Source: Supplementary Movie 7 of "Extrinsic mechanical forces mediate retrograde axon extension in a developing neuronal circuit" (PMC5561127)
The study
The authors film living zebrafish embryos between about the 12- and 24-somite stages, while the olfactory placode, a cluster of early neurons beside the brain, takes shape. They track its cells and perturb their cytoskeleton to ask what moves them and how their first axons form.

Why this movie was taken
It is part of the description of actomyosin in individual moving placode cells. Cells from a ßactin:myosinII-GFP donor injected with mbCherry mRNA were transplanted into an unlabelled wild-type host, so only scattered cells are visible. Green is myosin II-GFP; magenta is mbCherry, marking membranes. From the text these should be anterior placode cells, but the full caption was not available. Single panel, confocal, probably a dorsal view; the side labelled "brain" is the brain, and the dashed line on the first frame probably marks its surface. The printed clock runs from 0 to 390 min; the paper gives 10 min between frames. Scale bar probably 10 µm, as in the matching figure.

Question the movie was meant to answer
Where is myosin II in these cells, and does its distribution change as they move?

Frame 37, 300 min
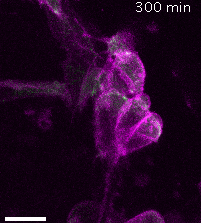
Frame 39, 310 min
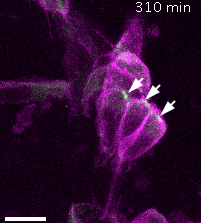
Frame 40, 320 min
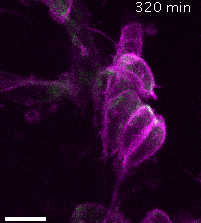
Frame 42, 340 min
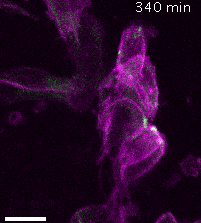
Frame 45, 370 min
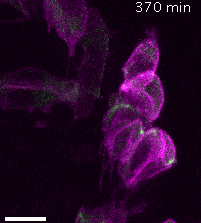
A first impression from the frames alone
Arriving cells may pivot about gathered tips and turn away from the brain. At 170 min these bodies lie almost parallel to the brain's flank. By 310 min they lean outward, and by 390 min their long axes are roughly 40-50 degrees off the flank. Between 340 and 390 min their shared brain-side taper moves only about 2 µm, while their rounded rears swing about twice as far laterally. This recreates the fan that the resident placode cells already show at 0 min, with tips together and bodies outward. The earlier notes describe a 1-2 µm sideways shift but no rotation. If real, it is a single-cell view of convergence along the brain switching to lateral movement: the tip stops and the rear keeps moving. A sideways step caused only by tissue drift would move tip and rear equally.

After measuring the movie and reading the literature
Arriving nose neurons lean outward, mostly before tips stop
Two young nose neurons arriving beside the fish brain end up leaning away from it, but only one shows a late swing of its rear about a nearly still tip, and that small late step is the known movement the paper already describes.

Neurons of the fish nose gather along the side of the brain and then move away from it. The first reader saw two arriving cells turn away from the brain and proposed that they pivot because their tips have stopped.

Two tests go against that account. The proposal needs the turn to follow tip arrest, but the outer cell already leans 55° at 270 min, when its tip still has about 10 µm to travel relative to the brain; the lean then drops to 37° at 330 min before rising to 58° at 390 min. It also needs the rear to outrun the tip in both cells. Between 340 and 390 min this holds in 1 of 2: the outer rear moves 4.9 µm sideways and the tip 2.0 µm, but the middle rear moves only 2.0 µm. The outer cell's excess, 2.9±1.5 µm, is modest. Two decisive tests, 3D tracks and a cut of the taper with the axis measured, cannot be made on this 44 µm projection.

What is seen is that both cells lie nearly along the brain at 170 min and lean outward by 390 min (2 of 2; -7° to 30° and 10° to 58°). The tip's final sideways step matches the shift of the brain within about 1 µm, though brain patches disagree, from 3 to 12 pixels. Brain rotation is small and in the opposite sense. The cause of the lean is untested: crowding by followers and overlap of cells in the projection both remain, and the outer cell's identity is uncertain from 210 to 300 min.

A swing about a fixed tip does occur elsewhere. In Movie 4, one measured cell keeps its tip nearly in place while its axis goes from 24° to 81°; up to 15° of this may be head bending. Two converging cells in Movie 10 do not turn outward.

The source paper reports the event as its main result: tips are held at the brain while cell bodies leave. Fig. 2d draws the change of axis and Fig. 3c shows the Movie 4 cells. Fig. 6b shows these very cells leaning at 310 min. Supplementary Fig. 9, which analyses this myosin experiment, plots movement along the brain only. The paper also finds that bodies move laterally with a cut or missing axon, which speaks against the tip driving that movement but does not test turning.

What is left as new is small: one cell whose lean rose before its tip stopped. Interest is low.

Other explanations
1. Crowding or shape change during convergence makes the early tilt (200-270 min): about 50% for that part. For: followers touch from behind; tilt precedes tip arrest. Against: no force measured.
2. Projection overlap or a changed outer cell: 44 µm maximum projection; at 210-300 min an extra membrane and flat lower edge cross the body. About 40% that it distorts the 270 min peak. Against: from 310 min profiles are cleaner, and Fig. 6b marks the same three cells at movie times 140, 150, 170 and 310 min.
3. Tissue drift plus landmark error: accounts for the tip and the middle rear fully, and cannot be firmly excluded for the outer rear. About 15% as the whole late effect.
4. Embryo rotation: about -4°, wrong sense here, about 5%. In Movie 4 head bending could give up to 15° of 57°.
5. Tip as a causal pivot: about 5%. The paper reports lateral movement with the axon cut or absent, but axis angle was not measured there.

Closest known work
PMC5561127 (opened, source): same switch, fixed tip, body moving out, shown in anterior, central and posterior cells. Left over: a measured axis angle, and that in one cell the lean rose before the tip stopped. PMC11666240 (opened at passages): restates convergence, then lateral movement with tips attached; no body-axis rotation in the passages read. PMC13478634 and PMC5155537 (abstracts only, not opened): olfactory orifice, and lens/otic placodes; different events.

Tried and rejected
A steady pivot from 170 to 390 min: refuted by the angle series. Both rears swinging twice as far as the tip: false for the middle cell. Tip arrest causing most of the lean: the tip was still moving. Rigid brain rotation: wrong sense. Drift alone: not favoured, but patch estimates vary from 3 to 12 px. Brain lateral drift over 270-340 min (17-20 px) was tracked on one elongating brain cell and is not used. Annotated repeat frames left out. Searches gave no separate report; Monnot et al. 2022, cited in PMC11666240, did not turn up and was not read.

